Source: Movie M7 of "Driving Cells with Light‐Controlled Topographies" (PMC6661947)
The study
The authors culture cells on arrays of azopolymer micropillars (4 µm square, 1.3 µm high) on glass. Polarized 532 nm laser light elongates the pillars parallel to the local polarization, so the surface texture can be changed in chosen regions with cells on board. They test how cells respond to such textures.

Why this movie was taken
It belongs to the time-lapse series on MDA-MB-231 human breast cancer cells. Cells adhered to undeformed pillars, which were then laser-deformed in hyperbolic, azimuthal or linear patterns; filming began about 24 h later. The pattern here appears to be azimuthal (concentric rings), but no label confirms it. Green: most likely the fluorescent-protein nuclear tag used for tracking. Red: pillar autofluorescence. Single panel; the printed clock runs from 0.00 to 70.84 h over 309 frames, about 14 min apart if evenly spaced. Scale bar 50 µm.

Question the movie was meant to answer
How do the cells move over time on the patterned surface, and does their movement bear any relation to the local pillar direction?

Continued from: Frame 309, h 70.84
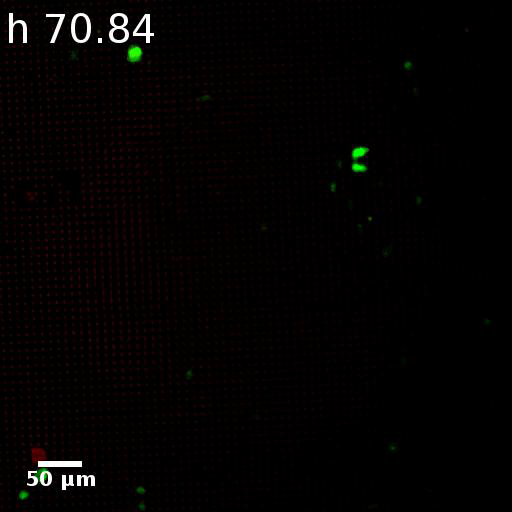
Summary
MDA-MB-231 cells crawl by protruding, adhering and contracting. Elongated pillars probably bias this cycle by favouring adhesions and stress fibres along their long axis, although neither is visible here. Throughout, the cells move vigorously over fixed pillars, following the rings in both directions and often crossing or leaving them.

At h 13.6–20.5, a fragment of the upper-left mass, marked by a bright speck, travels down the left flank and back up onto the arc. At h 18–20, a single cell apparently rounds about 150 µm of the inner lower arc while its nucleus turns with the pillars. At h 21–23, two neighbours part along the ring. Around h 29–33, a large body travels around the lower arc, and at h 44–45.5 it apparently sweeps about 210 µm up the left flank to the upper-left arc. From h 34, right-flank nuclei climb, descend and reverse in single file. Around h 63.5–70, one cell apparently covers about 340 µm, almost half the ring, then turns back.

Clusters repeatedly form, string out and break up, which suggests weak cohesion. The number of tagged bodies in view rises from nearly 70 to about 110 by h 25; division, arrival from outside and break-up of lobed signals could all contribute. The late loss of visible cells follows dimming that also affects the pillars, so it cannot be read as cell death.

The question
Yes: movement is related to local pillar direction, but loosely. On the rings (45–200 µm from the centre), about 70% of moves lasting roughly an hour ran more along the rings than across them (95% interval 67–73%). On the undeformed pillars outside, judged by the same directions, the figure was 53%, close to the 50% expected without guidance. The bias was stronger, 77%, within 45–135 µm of the centre. The two senses of travel were equally common, so the pillars supply an axis without a forward end. Typical displacement was about 18 µm per hour on and off the pattern, so the texture steers cells without speeding them up. The bias is already present in the first quarter of the film and stays similar, and it is the same for crowded and isolated cells. Elongated nuclei also lie preferentially along the rings, and hardly so outside.

Against strict guidance, about three moves in ten still ran more across the rings than along them. The upper-left mass crosses pillars at h 24.61, and two nuclei lie across pillars at h 70.84. The longest journeys rest partly on cell identity across fast steps, and the fastest moves are under-represented in these percentages.

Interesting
First, the compact cell near the ring centre stays within about 7 µm for some 65 h yet stays bright until the picture dims. The pillars there are scarcely more elongated than outside, and cells move freely on undeformed pillars, so the texture alone is unlikely to hold it. Poor spreading or quiescence is likelier. After a neighbour reaches it at about h 65–66, one slim body crawls away. My confidence is low with one cell; repeated patterns, viability dye and actin imaging would test it.

Second, very large bodies migrate among small cells, and the lobed upper-left one sheds pieces that then travel alone. They may be polyploid giants, fused cells, tight clusters or cells with tag in the cytoplasm. Other work describes polyploid giant MDA-MB-231 cells that bud offspring after drug treatment (PMC9960874), but nothing here shows budding directly. I am confident of the size difference, not the cause; DNA and membrane dyes would separate these.

Third, neighbours often touch, then part or reverse along the pillars, as at h 24–26, h 31.3–32.2 and h 62–63.5. In the second case two separate cells met, stayed together for about half an hour and drew about 55 µm apart. Pillars may channel contact repulsion into two directions. My confidence is moderate; comparing collision outcomes on rings and undeformed pillars, with Rac/Rho sensors, would test it.

